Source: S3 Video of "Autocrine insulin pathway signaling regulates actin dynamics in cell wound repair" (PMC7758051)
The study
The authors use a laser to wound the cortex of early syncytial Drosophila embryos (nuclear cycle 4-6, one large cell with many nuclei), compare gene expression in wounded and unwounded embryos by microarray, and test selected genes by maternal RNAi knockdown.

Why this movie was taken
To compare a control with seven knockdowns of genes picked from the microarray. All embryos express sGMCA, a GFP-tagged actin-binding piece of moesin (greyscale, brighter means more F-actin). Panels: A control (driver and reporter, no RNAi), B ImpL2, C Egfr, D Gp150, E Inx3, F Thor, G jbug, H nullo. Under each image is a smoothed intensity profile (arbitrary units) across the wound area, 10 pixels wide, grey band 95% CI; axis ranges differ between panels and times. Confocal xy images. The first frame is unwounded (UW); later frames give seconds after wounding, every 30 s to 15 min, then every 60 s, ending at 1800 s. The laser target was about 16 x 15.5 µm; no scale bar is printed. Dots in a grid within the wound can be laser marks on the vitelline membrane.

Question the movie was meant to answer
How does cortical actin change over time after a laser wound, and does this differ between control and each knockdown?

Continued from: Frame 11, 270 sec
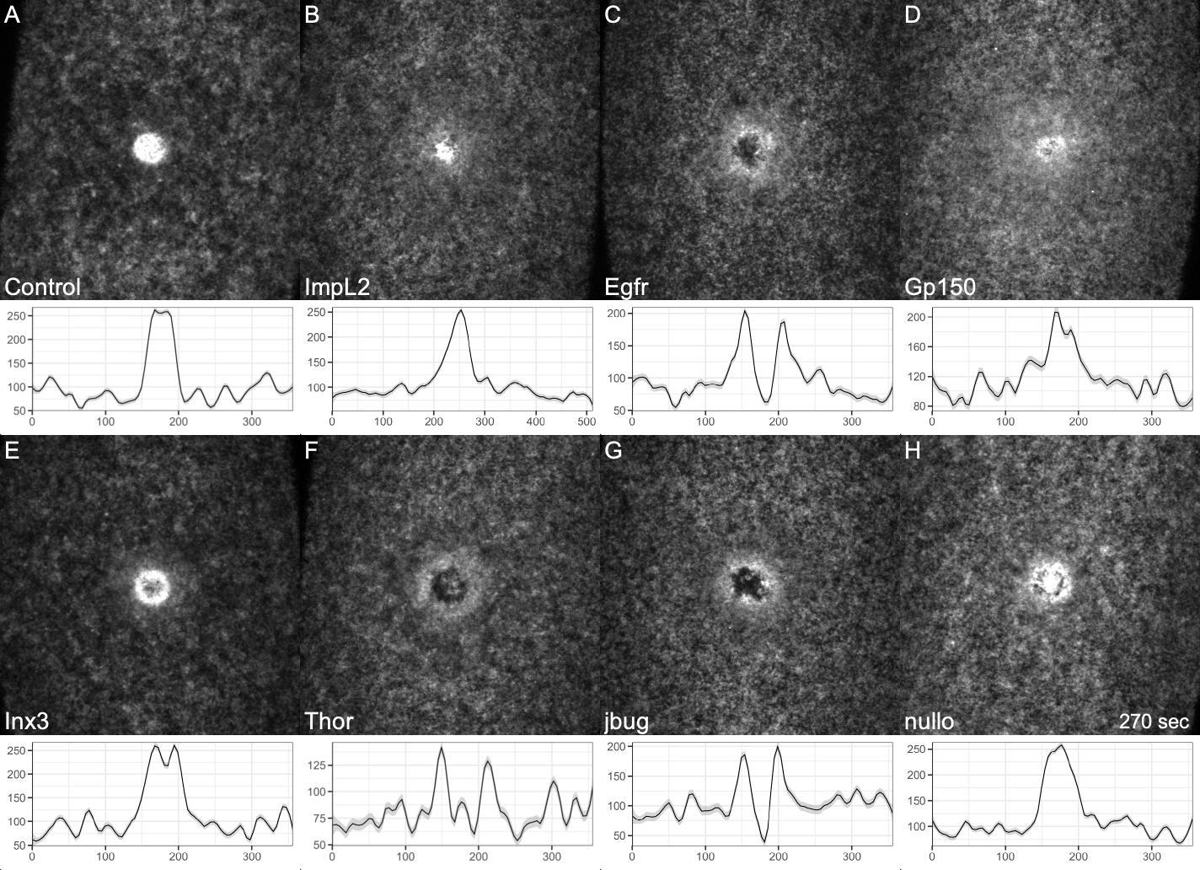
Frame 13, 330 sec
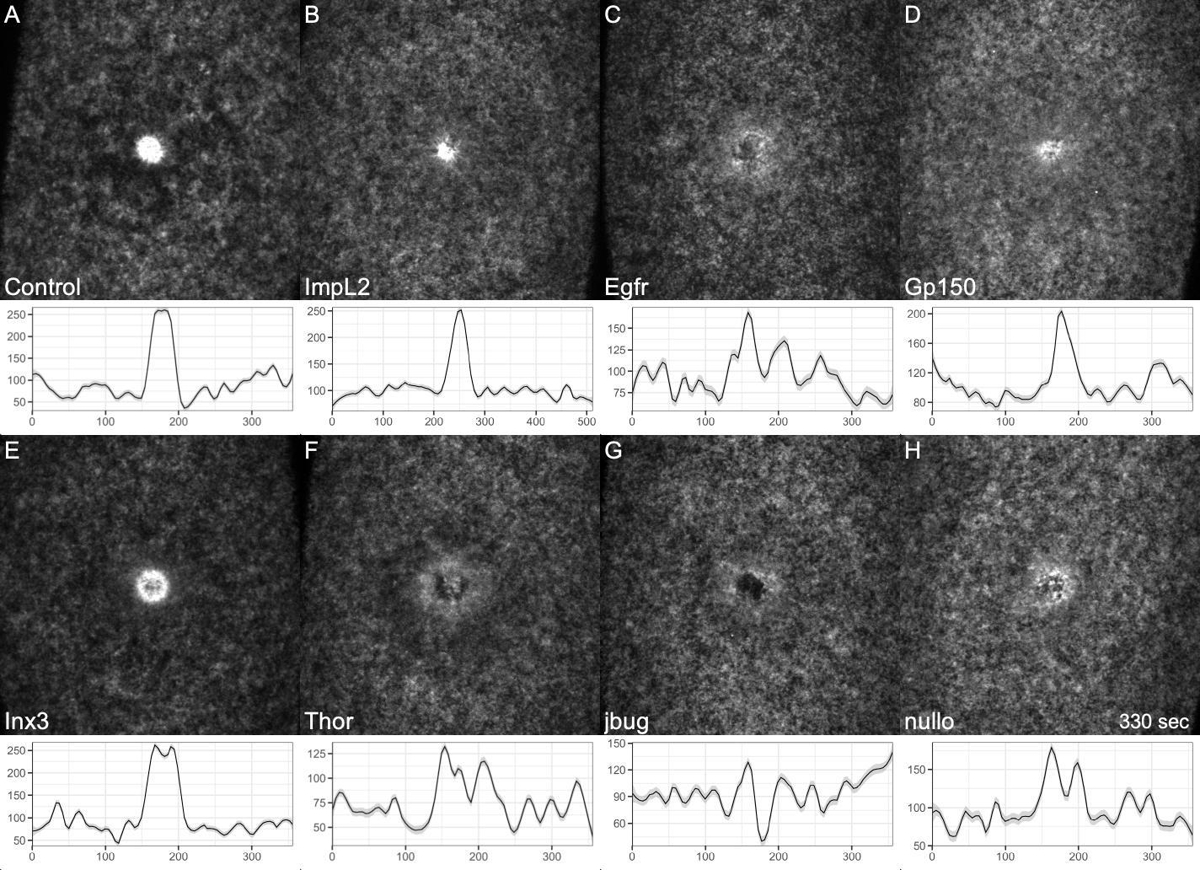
Several knockdowns now lose wound-edge F-actin before the gap is repaired, which suggests premature ring disassembly or weakened actin supply; in other work, rings made without the actin regulator SCAR also disassemble early (PMC10036328). jbug is clearest: its rim falls from about 185-200 to 110-130 while the floor stays near 40, leaving a hole with little ring to pull it shut. nullo's core drops from about 255 to twin peaks of 160-180 around a dip near 120, so its dense fill was transient. The surrounding cortex keeps roughly its brightness in both, so general bleaching is unlikely, although a local focal shift remains possible.

Egfr also loses rim actin, to about 135-170, yet its floor recovers from 60 to about 95, so refilling can resume there without a strong ring. Thor likewise gains patchy interior actin behind a slightly weaker rim.

The control's disc tightens slightly, and ImpL2 and Gp150 sharpen into single peaks as their halos fade. Inx3's bright ring closes slowly around a filling centre.

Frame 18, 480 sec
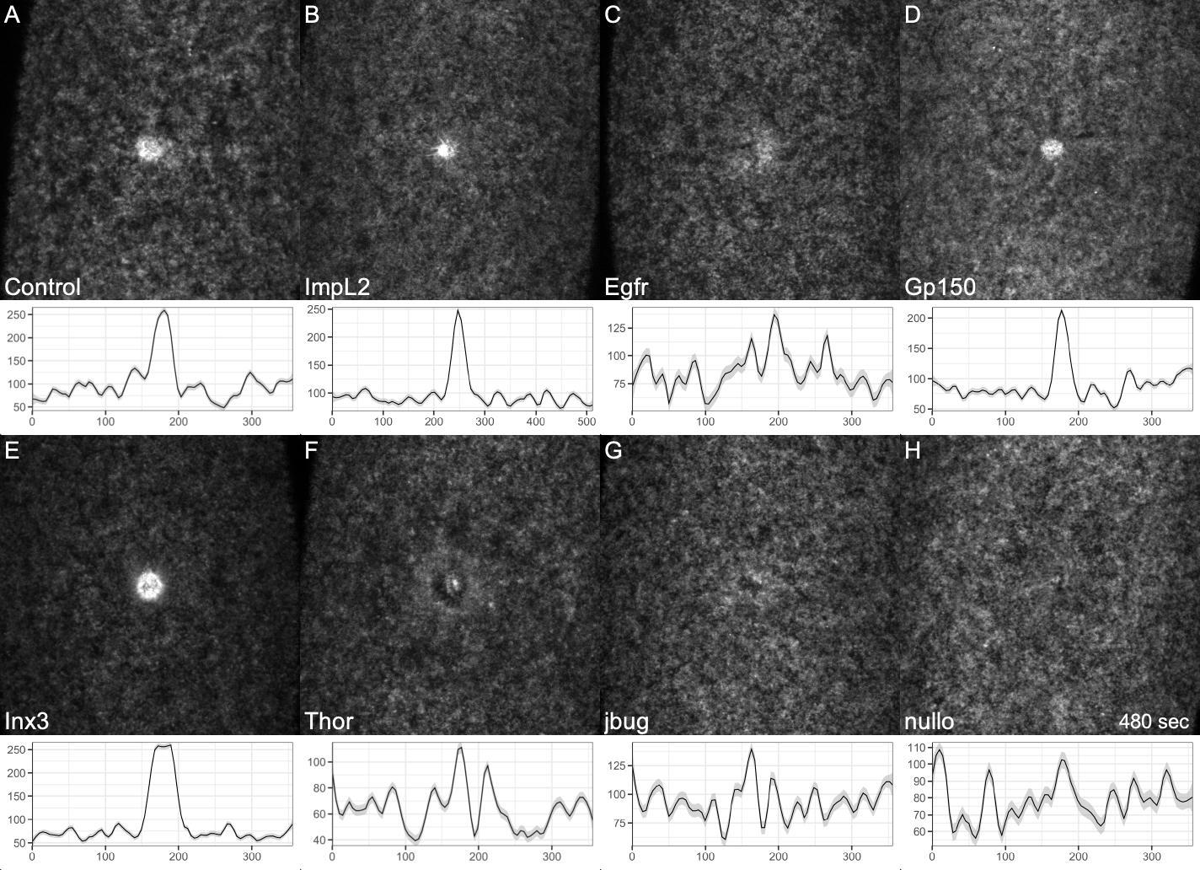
The cortex now restores continuity by two routes: some wounds keep a dense F-actin plug, while others blend back into the surrounding meshwork. nullo's twin peaks fade until its wound is almost indistinguishable by 420 s, with a final peak near 100 among flanking peaks of similar height. jbug's gap shrinks to a slit and largely fills by 480 s, its floor rising from about 40 to 70 without a strong ring. Early ring loss therefore did not prevent refilling, and in nullo it may be early remodelling. Local assembly from the neighbouring cortex probably fills these gaps, although restored actin need not mean restored strength.

Egfr's rim dissolves into a diffuse patch. Thor lags: its halo fades around a dark, partly filled hole with a bright core.

Inx3's ring finally fills into a probably saturated disc. ImpL2 and Gp150 hold compact plugs, while the control's disc loosens and loses its flat top, suggesting that disassembly is beginning.

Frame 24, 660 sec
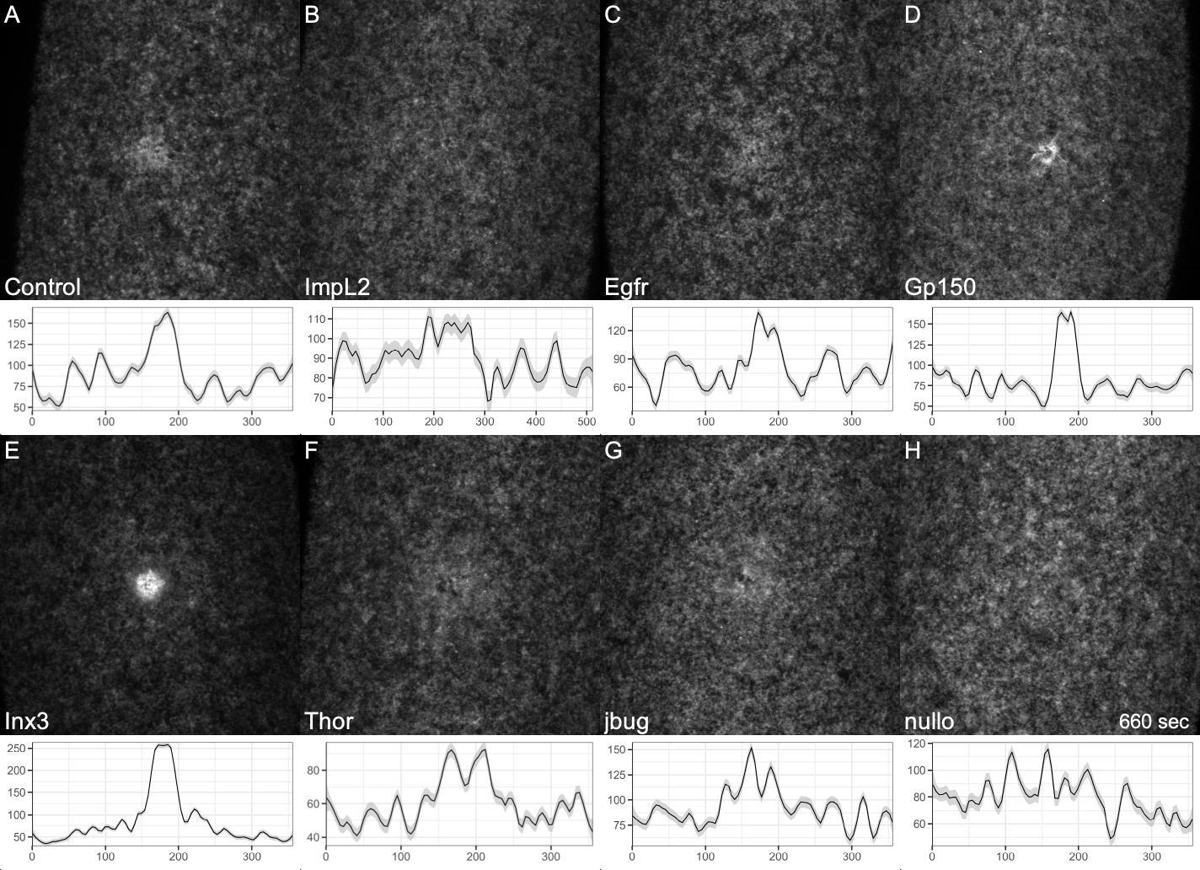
Repair now shifts from closing the wounds to remodelling, as the cortex takes apart actin plugs it no longer needs. The control confirms the disassembly suspected at 480 s: its disc fades steadily from about 255 to 160 and spreads into a soft patch. ImpL2's plug slips only from about 250 to 230 by 540 s, then collapses within two minutes into a broad rise near 110. Surrounding cortex dims far less, so local filament turnover, probably severing and depolymerisation after wound signalling fades, fits better than bleaching.

Gp150's plug frays into bright strands as its peak falls from about 210 to 160, suggesting uneven breakdown or release of tension. Inx3 lags: its probably saturated disc persists, with ragged edges and a faint halo.

Thor finally fills its hole; its central dip, near 75, now exceeds much of the flanking cortex. Egfr's diffuse patch persists, and jbug regains a modest, broad enrichment around small dark gaps, perhaps late cortical reinforcement. nullo remains indistinguishable from surrounding cortex.

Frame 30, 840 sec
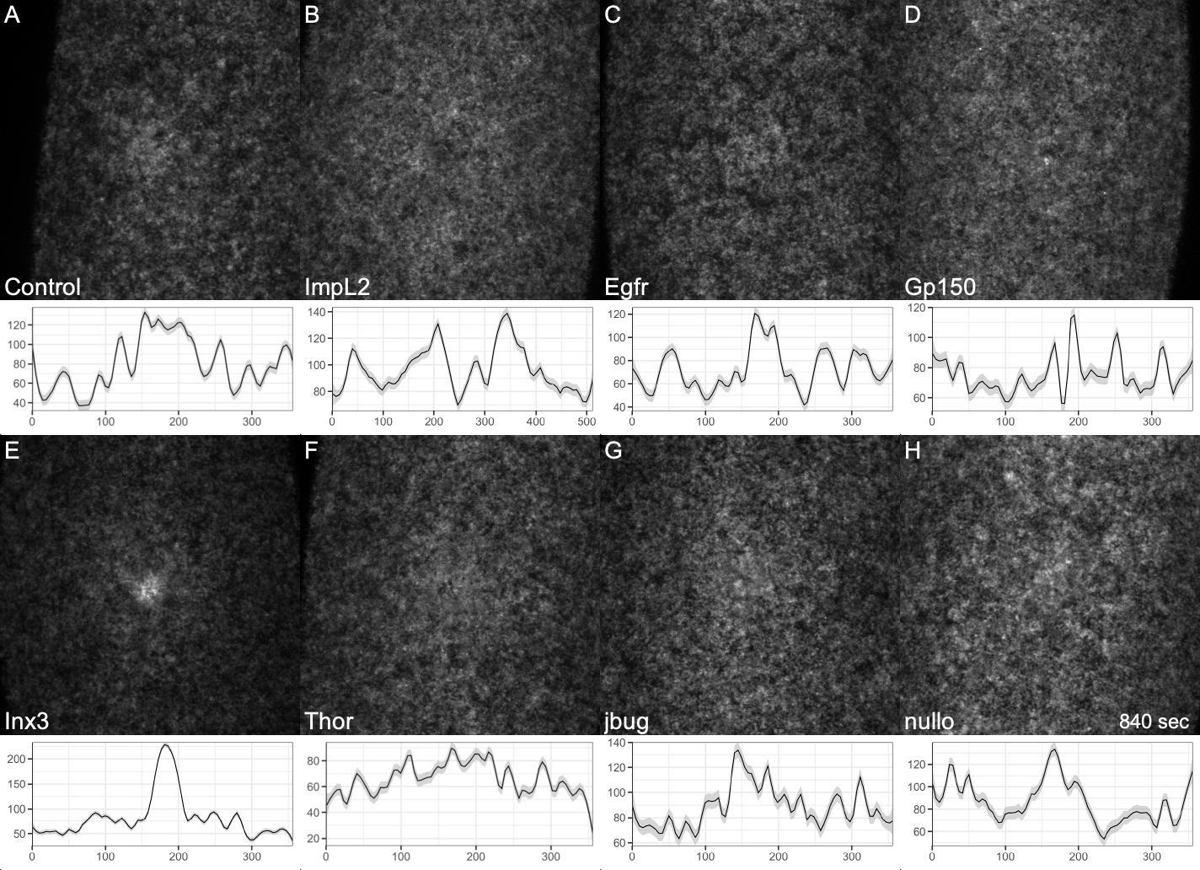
Remodelling now reaches the slowest wounds, as the cortex dismantles its remaining dense actin. Inx3 finally joins in: its disc loses the flat, probably saturated top and shrinks to a ragged core near 230 within a faint halo. The delay fits its late filling, although saturation may have hidden earlier loss. Gp150's strands collapse into one small spot, the peak falling from about 160 to 115, so the last bundled filaments are probably being severed or depolymerised.

The control's patch fades from about 160 to 130 and flattens into a broad plateau; Egfr's dims only slightly. Such low, wide enrichment could reflect lingering wound signalling or a cortex still thicker than its neighbours.

Thor's central dip and jbug's small dark gaps disappear into broad, mottled actin, so continuity is restored without a focused plug.

nullo's healed site responds again after blending in: from about 720 s bright clusters gather over the old wound, until it is about a third brighter than cortex along the same axis, which stays level. The site may retain altered cortex or wound signalling. ImpL2's brightening is instead shared by distant cortex with no wound focus, so general cortical fluctuation, perhaps tied to the nuclear cycle, is likelier there.

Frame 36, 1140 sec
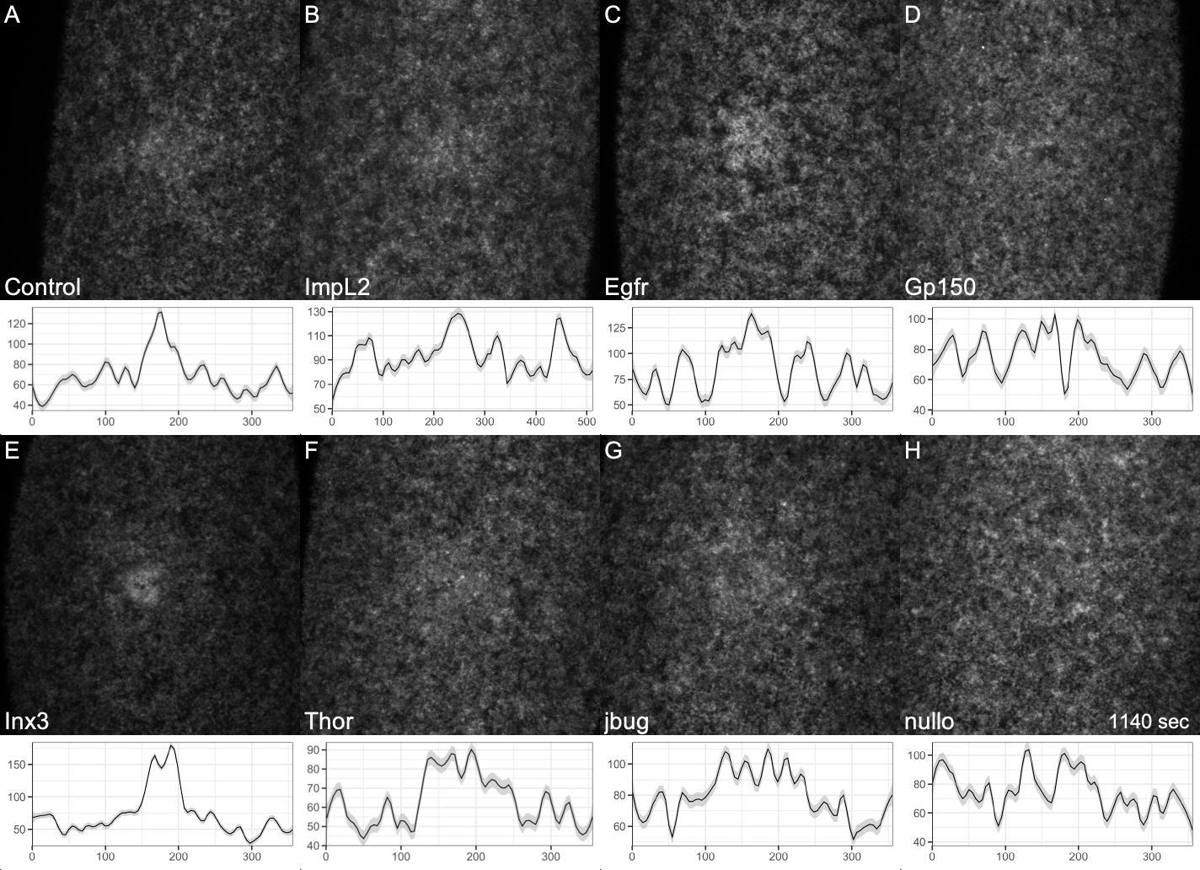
The cortex is now mostly in slow remodelling, and several healed sites still behave differently from their surroundings. Inx3 continues dismantling its plug: the peak falls from about 230 to 165-180, mostly by 1020 s, then splits around a shallow dip as the core becomes a small hollow disc. The plug's centre is probably losing filaments faster than its edge; with the floor near 145, this is not a reopened wound.

ImpL2 brightens over its old wound around 1020-1080 s, to about 175, nearly one and a half times the surrounding cortex, then fades to about 130. jbug rises to about 150 at the same time and falls to 110, but distant cortex shares much of its change. Egfr dips, then rises to about 135 in a coarse, broad patch, while nullo's local rise fades by about 960 s. Cortical contractions are prominent in nuclear cycles 4-6 (PMC10645513), so cycle-linked changes may act on a site with residual wound signalling or thicker cortex, though focus could contribute.

Small dark gaps now dot Egfr's cortex well away from the wound. Gp150's last spot disappears, while control and Thor keep modest enrichment.

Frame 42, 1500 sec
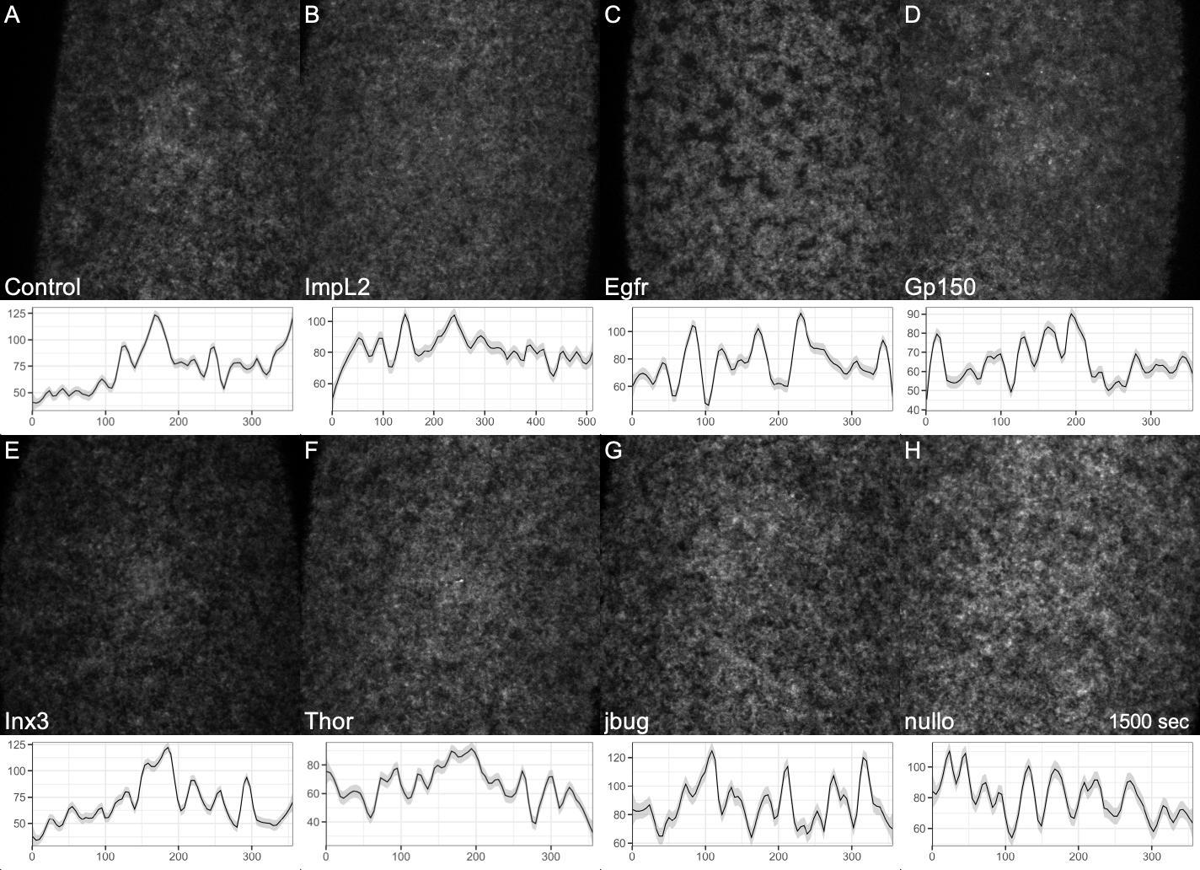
Most cortices are now regaining an ordinary meshwork, while some healed sites still respond differently from their neighbours. Inx3 continues the most delayed dismantling: its peak falls steadily from about 180 to 120, and the small hollow disc dissolves into a faint patch still clearly above its surroundings, consistent with continued filament turnover.

Gp150 shows that an apparently healed site can keep a memory of injury. Its cortex brightens broadly near 1320 s, then F-actin concentrates over the old wound, reaching about 135 near 1380 s before dropping to 90. Like the earlier rises in nullo, ImpL2 and Egfr, this pulse probably reflects a nuclear-cycle change acting on altered cortex, though focus could contribute.

Control enrichment also weakens and returns, to about 125, so persistence alone is not a knockdown defect. Egfr's patch disperses while the dark gaps across its whole cortex become larger and more distinct, suggesting general reorganisation rather than wound reopening. ImpL2 becomes finely uniform, Thor keeps a broad, low rise, and jbug and nullo show no distinct wound structure.

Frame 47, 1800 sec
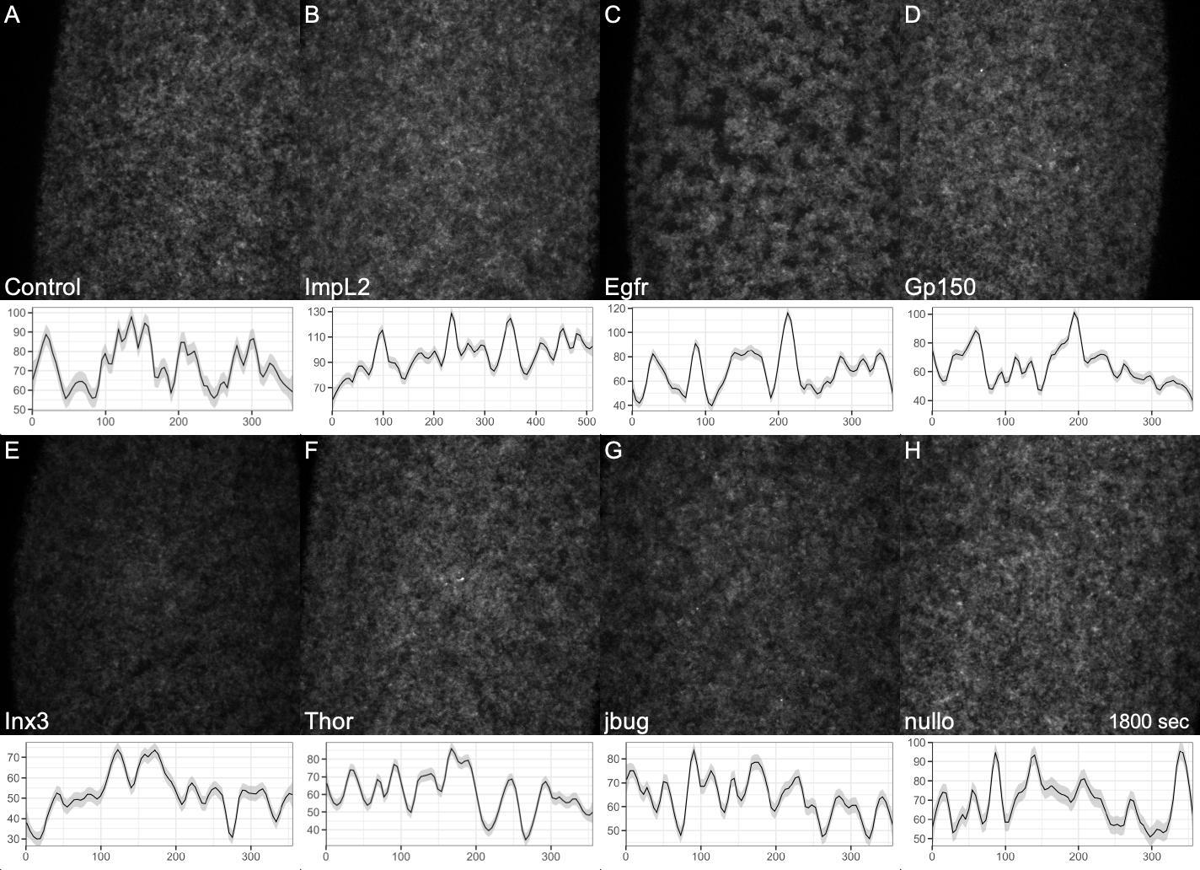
The cortices are finishing repair by losing their last wound-specific F-actin, while whole-cortex changes now dominate. The control's enrichment has blended into the mottle by about 1620 s, leaving fluctuations of 55-100 units. Inx3's faint patch lasts until 1740 s, near 100, then falls to about 73 over flanks near 50. Thor still keeps a broad central rise, about a third above the cortex along the same axis, so its site has not fully returned to baseline.

jbug brightens broadly around 1560-1620 s, about ten minutes after its previous cortex-wide rise, then dims below 85. nullo also dims, while ImpL2 and finally Gp150 brighten across much of the cortex. Nuclear-cycle regulation of cortical actin probably drives these shifts, although focus could contribute.

Egfr's cortex separates further into coarse F-actin islands as gaps widen and merge, with troughs near 40. Because gaps extend far beyond the wound, they suggest cortical reorganisation or weakening rather than simple reopening. The study's GstD1 and GstD2 knockdown embryos develop similar gaps, so this cannot be tied to Egfr loss.

